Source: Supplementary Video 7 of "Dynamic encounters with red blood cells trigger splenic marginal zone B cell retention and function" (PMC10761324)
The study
The authors ask how marginal zone B cells in the spleen sense blood flow, focusing on the adhesion GPCR CD97 and its ligand CD55, which is present on red blood cells. Cultured cells expressing CD97 are used to test what happens when the receptor is pulled mechanically.

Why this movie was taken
It is one of two examples with wild-type CD97; other movies show CD97 mutants. A live HEK293T cell expresses CD97–Scarlet (shown green) and the anillin–GFP biosensor for active RhoA (shown blue). A 2.2 µm bead coated with mouse CD55, held in an optical trap, touched the cell for about 30 s before being pulled away at 2 µm per s. The white circle marks the pulling area. A blue arrowhead marks the pulling point: it appears when pulling starts and disappears when pulling ends. Single panel; the clock (minutes:seconds) runs from 0:00.00 to 0:38.50. The frame interval is not stated. Scale bar 5 µm.

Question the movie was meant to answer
Does the active RhoA signal change at the bead site when the bead is pulled, and if so, when and where?

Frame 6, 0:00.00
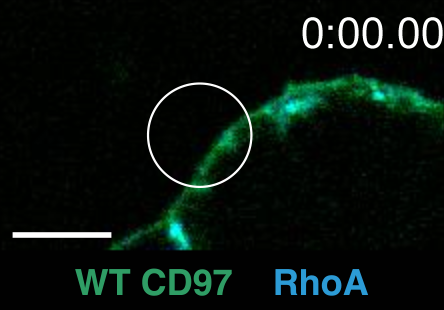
This HEK293T cell carries CD97, an adhesion GPCR, along its surface, and CD97–Scarlet traces the plasma membrane as a nearly continuous rim. CD97's extracellular part binds CD55. In adhesion GPCRs of this type, that part is cleaved but stays non-covalently attached to the membrane-spanning part, capping a tethered agonist peptide. Force on the ligand could free or expose this peptide, and CD97 is known to couple to Gα12/13, whose RhoGEFs load RhoA with GTP. Anillin–GFP binds GTP-loaded RhoA, so its accumulation at the cortex reports where RhoA is active, with a short delay for recruitment. The CD55-coated bead, itself unlabelled, lets the experiment ask whether tension on bound receptors, rather than binding alone, triggers this pathway, and whether the response stays local.

The cell is now at its pre-pull baseline: no arrowhead is present, and the membrane in the pulling area curves smoothly without a tether. CD97 is present there, but active RhoA is only modest. Stronger RhoA patches sit on the cortex just beyond the circle, farther along the rim, and where the membrane meets another edge below, possibly a cell contact. This existing activity probably reflects ordinary cortical contractility, so any pull response must be judged against it.

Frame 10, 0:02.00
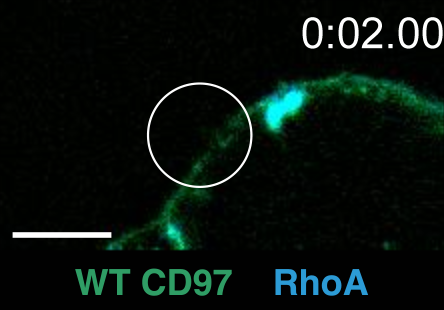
Active RhoA apparently concentrates at the cortex just outside the pulling area before any pull is marked. The RhoA patch already present there changes little over the first half second, then grows more than fourfold in total signal between about 0.5 and 2 s, condensing into a compact, inward-bulging focus. Inside the circle, the cell rim instead loses about a third of its CD97 and half of its sensor signal, and the smaller RhoA spot farther along the rim fades, so this is not a general rise.

With no arrowhead or tether, this change can't be assigned to the marked pull. The cell may be starting a spontaneous pulse of cortical RhoA, in which RhoGEFs load RhoA locally and recruit the sensor, or responding to stress from the bead contact itself. The speed, together with the fading rim nearby, also fits a membrane fold or sensor-rich cortex moving into focus. The baseline at the pulling area is therefore low but not steady, with a strong focus beside it.

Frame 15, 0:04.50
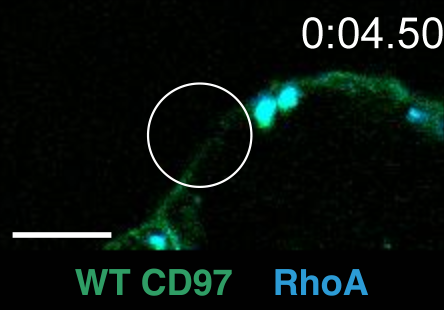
The cell keeps active RhoA concentrated in discrete cortical foci outside the pulling area, still without a marked pull. The strong focus beside the circle persists and gradually narrows at its middle, resolving into two compact bodies by 4.5 s, the nearer one slightly closer to the circle. Both appear rich in CD97 as well as the sensor, although GFP bleed-through could contribute. This favours folded membrane or clustered sensor and receptor over RhoA activation alone; a contracting cortical patch breaking up is also possible.

Farther along the rim, a small RhoA spot emerges at about 4 s and persists, while the spot at the possible contact below shifts and fluctuates. RhoA is therefore patchy at baseline. Within the circle, the CD97 rim fades further and RhoA stays low, probably because this membrane is leaving the focal plane, so weak RhoA there need not mean lost activity.

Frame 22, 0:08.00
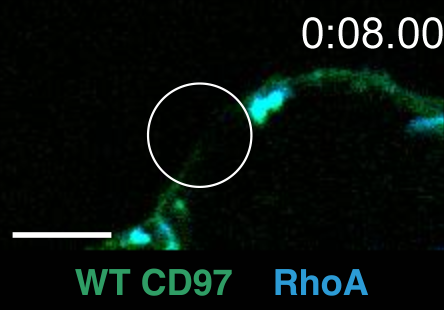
The cell keeps its strong cortical focus just outside the pulling area, still with no marked pull. The two bodies seen at 4.5 s rejoin within about a second into one bilobed structure. The earlier separation was therefore brief, which weakens the idea of a contractile patch breaking up and better fits a persistent fold or cluster flexing through the focal plane. The structure is not static, though: between 4.5 and 8.0 s it loses about a quarter of its signal and slides roughly 0.4 µm toward the circle, as the cell margin or the focal plane shifts.

Within the circle, CD97 fades almost completely along the stretch nearest the focus, while RhoA stays low. The membrane is probably still tilting out of focus, though the unlabelled bead could be displacing it. Just inside the cell below the circle, a faint CD97 spot sharpens by 6.5 s and persists, possibly an endosome. At the possible contact, RhoA-rich patches rearrange along both membranes, and the far-rim spot gives way to a streak, so baseline RhoA remains patchy and mobile.

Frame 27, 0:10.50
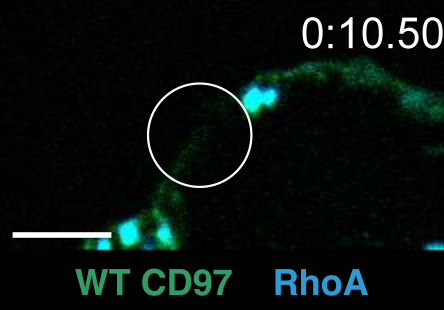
The cell still shows no marked pull and no sustained RhoA response in the pulling area, where the CD97 rim stays barely detectable. The neighbouring focus keeps changing shape: its outer lobe is largely lost by 9 s, returns by 10.5 s, and the whole structure edges toward the circle. Its reversible shape again fits a mobile fold or cluster of sensor and receptor better than a new wave of RhoA activation.

A compact, sensor-rich spot appears just inside the membrane at the circle's lower edge at 9.5 s and is gone half a second later. Cortical recruitment and release would probably be slower, so this is more likely a vesicle or aggregate crossing the focal plane.

At the possible contact, RhoA signal strengthens into several compact foci, while the far-rim streak gives way to a broader, weaker patch along the membrane. Bright foci therefore arise without pulling, so a pull response would need to persist at the bead site.

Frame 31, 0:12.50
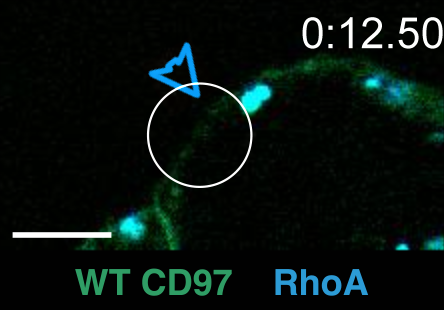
The pull now begins: the arrowhead first appears at 12.5 s, so tension on the CD55–CD97 bonds starts in the half second before this frame. The cell shows no RhoA response at the bead site yet. At 2 µm per s the bead has moved at most about 1 µm, and G-protein coupling, RhoGEF activation and sensor recruitment probably need longer. CD97 now traces a faint, nearly continuous rim across the circle, without a tether. That recovery began before the arrowhead, so it probably reflects membrane returning toward the focal plane, with any tug adding little so far.

The focus beside the circle had already compacted into a single oval by about 12 s and doesn't change at pull onset. At the possible contact, the sensor largely leaves the inner membrane while CD97 remains, leaving one focus on the opposing side. A RhoA spot also emerges on the far rim at 12 s. Both changes precede the marked pull, so neither can be credited to it.

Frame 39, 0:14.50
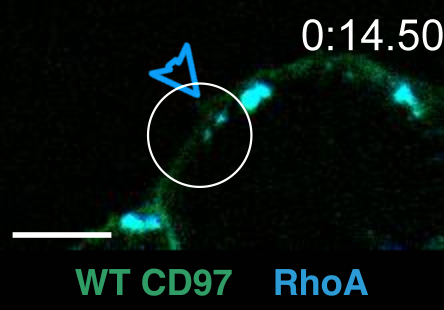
Active RhoA begins to appear in the pulled part of the cell, about 2 s after the arrowhead. A faint sensor arc lies just inside the membrane at 14.0 s, and by 14.5 s two small foci sit on the cortex between the pulling point and the older neighbouring focus. CD97 meanwhile forms a shallow peak toward the arrowhead, with faint membrane lying outside the new foci. The bead is probably tenting the membrane through its CD55–CD97 bonds, with RhoA switching on near the base.

This order fits tension exposing CD97's tethered agonist, then Gα12/13 and RhoGEFs activating RhoA, though 2 s is fast for that route. Stretch signalling or membrane shifting through focus could also contribute, and the foci are weak and not yet shown to last. The neighbouring focus is unchanged, but foci at the possible contact and far rim strengthen and rearrange too, so location alone doesn't prove a bead-specific response.

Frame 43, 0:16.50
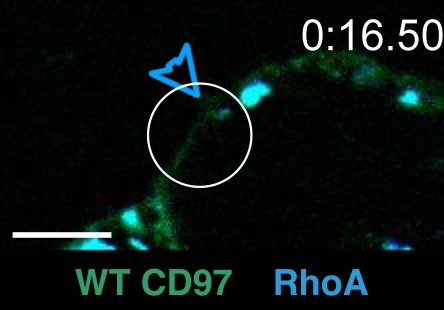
The cell keeps a weak RhoA signal in the pulled region, but it doesn't build up. The two new foci briefly link into a bent arc at 15.0 s. The one farther from the older neighbouring focus then fades by about 15.5 s, while the nearer one persists as a small, shape-changing spot to 16.5 s. Some sensor has therefore stayed for over 2 s, which favours local RhoA activation over a passing vesicle, though membrane shifting through focus remains possible.

The CD97 rim now runs thin and straight up to a corner beneath the arrowhead, consistent with membrane tented under tension. At the stated speed the bead should have travelled roughly 8 µm, yet no tether that long is visible. It may be too thin or out of focus, or some bonds may have slipped.

At the possible contact, foci split, vanish and reappear, and a diffuse patch forms on the far rim, so the pulled-site signal is still weaker than this background activity.

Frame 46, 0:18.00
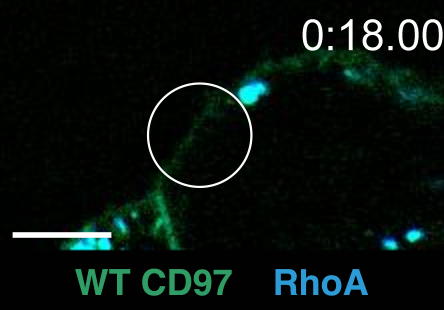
The marked pull ends between 17.5 and 18.0 s, after about 5 s, and the cell has already lost most of the weak RhoA signal that appeared during it. The remaining focus shrinks to a dot at 17.0 s, becomes faint and diffuse by 17.5 s, and is nearly gone at 18.0 s. Its decline therefore starts before the arrowhead disappears. If it did report RhoA-GTP, receptor bonds may have slipped early, with GTP hydrolysis outpacing new RhoGEF activity; the membrane tilting out of focus is equally possible.

The CD97 rim broadens from 17.0 s and remains a faint, continuous slope, with no abrupt recoil when pulling ends. This fits gradual relaxation or tilting better than sudden release of a strongly loaded tether, though a recoil between frames could be missed.

The older neighbouring focus persists, while compact far-rim foci give way to diffuse patches at 18.0 s. Fading is thus not unique to the bead site. So far, no sustained RhoA response has followed tension, but Gα12/13 signalling could still produce a delayed one.

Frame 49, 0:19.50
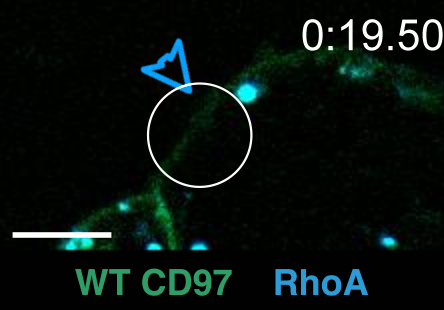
The cell enters a second marked pull, with the arrowhead returning between 19.0 and 19.5 s after a pause of about 1.5–2 s. The pull that ended near 18.0 s was therefore only the first. The pause is far shorter than the initial 30 s contact, so the bead probably stayed attached or quickly re-engaged CD97; the unlabelled bead can't show which.

During the pause, the last RhoA haze in the pulling area disappears and no delayed response develops. At 19.5 s the CD97 rim there is still faint, broad and straight, with no peak toward the arrowhead and no sensor focus. At most half a second of pulling is too little to judge Gα12/13 signalling.

The neighbouring focus loses its outer lobe and rounds up by 19.0 s, before the second pull. A far-rim patch condenses and then spreads, while foci rearrange on both sides of the possible contact, so background RhoA stays restless and this pull starts from a low local baseline.

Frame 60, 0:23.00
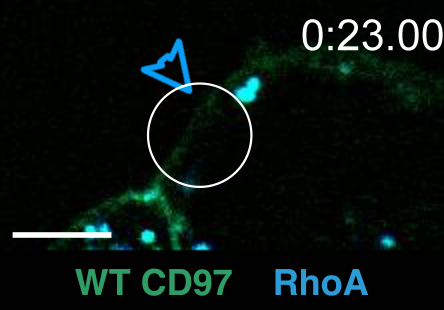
The cell produces only a brief RhoA signal at the bead site during this second pull, which is still under way about 3.5 s after it began. A small sensor spot appears at 20.0 s, roughly 0.5–1 s after the pull starts, within a few tenths of a micrometre of where the first pull's last focus faded. This cortex may therefore respond repeatedly to tension. But the spot shifts toward the neighbouring focus as it sharpens at 20.5 s and is gone by 21.0 s. It comes sooner and lasts less long than the earlier foci, which fits a passing vesicle or a piece of the mobile neighbouring focus at least as well as CD97–Gα12/13 signalling.

CD97 still traces a faint slope without a tether, so force transmission remains uncertain. The neighbouring focus regains its outer lobe, on the side away from the bead, by 20.5 s.

At the possible contact, active RhoA flares at the membrane junction, disperses by 20.5 s and returns as a short CD97-rich band at 23.0 s. Several round foci lie inside the lower cell's outline, so not all contact-side signal is cortical RhoA, as earlier notes implied. Far-rim patches fade.

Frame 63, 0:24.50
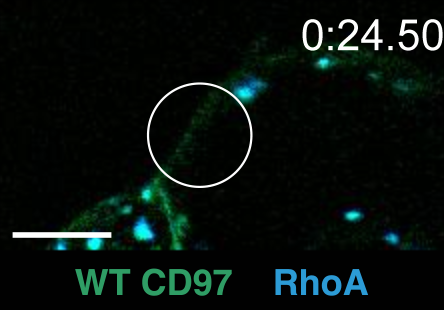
The cell finishes the second pull between 24.0 and 24.5 s, again after about 5 s, without building a RhoA response at the bead site. A faint dot appears on the CD97 rim within the circle at 23.5 s and is gone by the next frame, while a weak sensor haze at the lower edge fades out. The rim stays a faint slope with no visible recoil, so CD97 may have been only weakly loaded, or any response lay outside this plane.

The neighbouring focus changes late in the pull: its outer lobe becomes diffuse, the whole structure dims at 24.0 s, and the inner lobe brightens again at 24.5 s. The outer part now looks sensor-rich but CD97-poor, so receptor and sensor are not locked together there. Focal shift or motion between channels could produce this too.

A far-rim focus strengthens from 23.5 s and persists, and the junction signal compacts. Bright foci also lie deep inside the pulled cell, probably vesicles or sensor aggregates rather than cortical RhoA.

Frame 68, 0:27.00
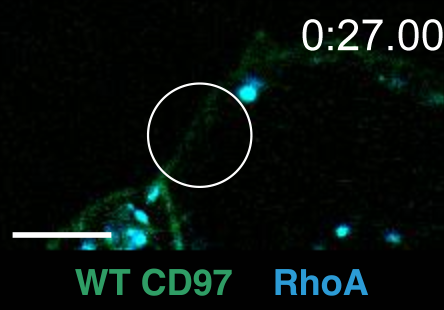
The cell rests after the second pull and still builds no delayed RhoA response at the bead site. About 14.5 s after the first pull began, CD97 remains a faint slope across the circle with no sensor focus on it. Slow Gα12/13 signalling therefore has little support here so far, although poor membrane focus could hide a weak response.

In the neighbouring focus, the outer part stays sensor-rich and CD97-poor until 26.0 s, making a momentary mismatch between channels less likely. By 26.5 s its inner part has condensed into a bright round body rich in both signals, leaving a faint outer haze. This could be delayed local RhoA activation, but similar remodelling occurred before any pull. Just beyond it, a small outward CD97 projection becomes clearer, perhaps a filopodium.

Foci inside the lower cell regroup every half second, as moving vesicles or aggregates might, while the junction focus persists and elongates. The far-rim focus I called persistent is lost by 26.0 s.

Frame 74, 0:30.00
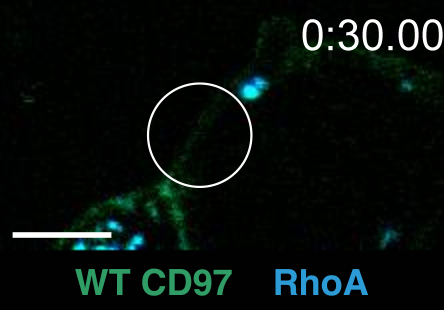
The cell remains between pulls and still shows no sustained RhoA response at the bead site, now about 17.5 s after the first pull began. A sensor- and CD97-containing spot appears just inside the circle's lower edge at 28.0 s, lies closer to the junction at 28.5 s and is gone by 29.0 s. Like the similar spot before any pull, it is probably a vesicle crossing the focal plane.

Beside the circle, the outer haze around the round body regains a compact lobe by 30.0 s, so its condensation was another reversible shape change. Just beyond it, the pointed CD97 projection broadens into a faint, blunt protrusion by 30.0 s. That makes a filopodium less likely; a bleb driven by cortical contractility or a ruffle is possible, as is tilting membrane.

The junction focus I called persistent shifts inside the lower cell's edge and fades by 28.0 s, while CD97 stays at the junction, so it was probably not stable junctional RhoA.

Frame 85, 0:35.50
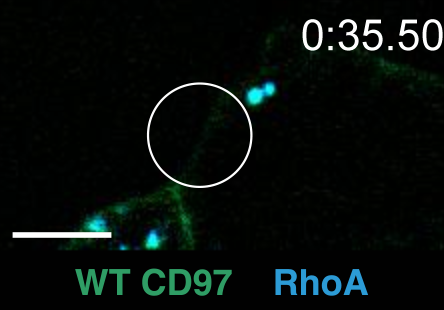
The cell still builds no RhoA response at the bead site, now 23 s after the first pull began and about 11 s after the second ended, with no third pull marked. Gα12/13 signalling would probably have had time to emerge, though the CD97 rim there is fainter than before, so a weak response could be missed.

The neighbouring focus resolves into two round bodies by 31.0 s, and they stay distinct as the gap widens around 34.5 s. Both remain compact and rich in CD97 and sensor, which now favours paired vesicles or aggregates over a fold; bleed-through remains possible. The blunt protrusion beyond them fades without advancing. The bodies and the cell contact both shift a few tenths of a micrometre in the same direction, so the whole margin or sample is probably moving rather than the junction alone.

The far-rim focus disperses by 34.5 s, as does the deep focus. Sensor returns to the junction repeatedly: at its upper corner at 31.5 and 34.0 s, farther down the contact at 32.5–33.0 s, and just on the pulled cell's side at 34.0 and 35.0 s. Each visit lasts about a second or less, and foci inside the lower cell keep regrouping too, so mobile vesicles explain this better than steady junctional RhoA.

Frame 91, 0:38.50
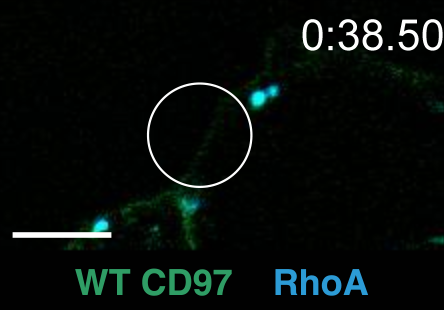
The cell reaches the end of the recording, about 14 s after the second pull, without a delayed RhoA response at the bead site; CD97 there stays a faint slope with no sensor focus. The only local candidate for a tension response is the weak signal from about 14.0 to 17.5 s in the first pull. The second pull gave just a fleeting spot, so this cell alone offers only tentative evidence for CD97 mechanosignalling.

Just outside the circle, a sensor spot again lies on the pulled cell's side of the junction at 36.5–37.0 s, as it did at 34–35 s, and is missing at 37.5 s. One then appears at the junction's upper corner at 38.0 s and broadens by 38.5 s. This recurrence fits vesicles visiting the membrane, or repeated cortical RhoA activation there; neither is clearly tied to pulling.

The paired bodies beside the circle persist, the outer one dimming and partly recovering, which again fits vesicles or aggregates. Foci inside the lower cell largely vanish after 36.5 s, except for one that stays near its outer margin.

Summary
CD97 on this HEK293T cell can bind CD55 on the bead. Tension on that bond could expose CD97's tethered agonist, letting Gα12/13 and RhoGEFs activate RhoA; anillin–GFP then gathers where RhoA-GTP is present. At rest (0–12 s) the cell already had patchy sensor signal, including a patch beside the pulling area that grew more than fourfold between 0.5 and 2 s, before any marked pull. During the first pull (about 12.5–17.5 s) CD97 membrane briefly peaked toward the bead, and weak sensor foci appeared nearby at about 14 s, then faded by 18.0 s. The second pull (about 19.5–24 s) gave only a spot seen at 20.0–20.5 s. No delayed response followed by 38.5 s. The neighbouring focus changed shape throughout and ended as two bodies, while foci elsewhere came and went. CD97 almost vanished from the far rim, yet the cell contact kept more than half its signal and the rim in the circle partly recovered between 9 and 15 s. Tilting or focal drift therefore explains most of the rim's loss better than bleaching, and weak late responses could be missed.

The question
Partly. Active RhoA signal may have risen locally during the first pull: a faint arc at 14.0 s, about 1.5 s after the arrowhead appeared, became two foci by 14.5 s, about 1.6 µm from the pulling point and between it and the older focus. One remained to 16.5 s, and the signal was nearly gone at 18.0 s. The second pull did not clearly repeat it (spot gone by 21.0 s), and no rise followed through 38.5 s. The bright focus beside the circle predates pulling, so it isn't a response. A brighter one-frame spot crossed the circle's edge at 9.5 s without pulling, and changes elsewhere were stronger, so this cell alone gives no firm conclusion. The study's other recordings add weight: a second wild-type cell gains a much brighter sensor body inside the circle 2 s after its arrowhead appears and keeps it to the end, whereas two T419G CD97 cells form no comparable focus. The delay fits this cell's, but these few cells cannot prove that CD97 caused the rise.

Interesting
First, the bodies beside the circle stay rich in CD97 and sensor yet repeatedly change shape. They may be paired endosomes or aggregates rather than RhoA-active cortex. Confidence is low to moderate; both signals saturate there and bleed-through could contribute. Single-label controls, an endosome marker and a RhoA-binding-dead sensor would test this.

Second, at 24.0–26.0 s the outer part of this structure was sensor-rich but CD97-poor. Sensor may sometimes gather without receptor, perhaps on actin or separate vesicles. Confidence is low, because focus or unequal bleaching could mimic it. Simultaneous two-channel volumetric imaging with an actin marker would help.

Third, foci inside the two cells become numerous by about 19–27 s and are largely gone by 38.5 s. The upper corner of the lower cell climbs about 1.4 µm into view by 20 s, so part of the early increase is simply more of that cell being visible. Vesicles may also have moved through the plane, or stress or light may have altered trafficking. Confidence is low; their timing doesn't match the pulls. Volumetric imaging of unpulled, equally illuminated cells over a wider field would separate these.

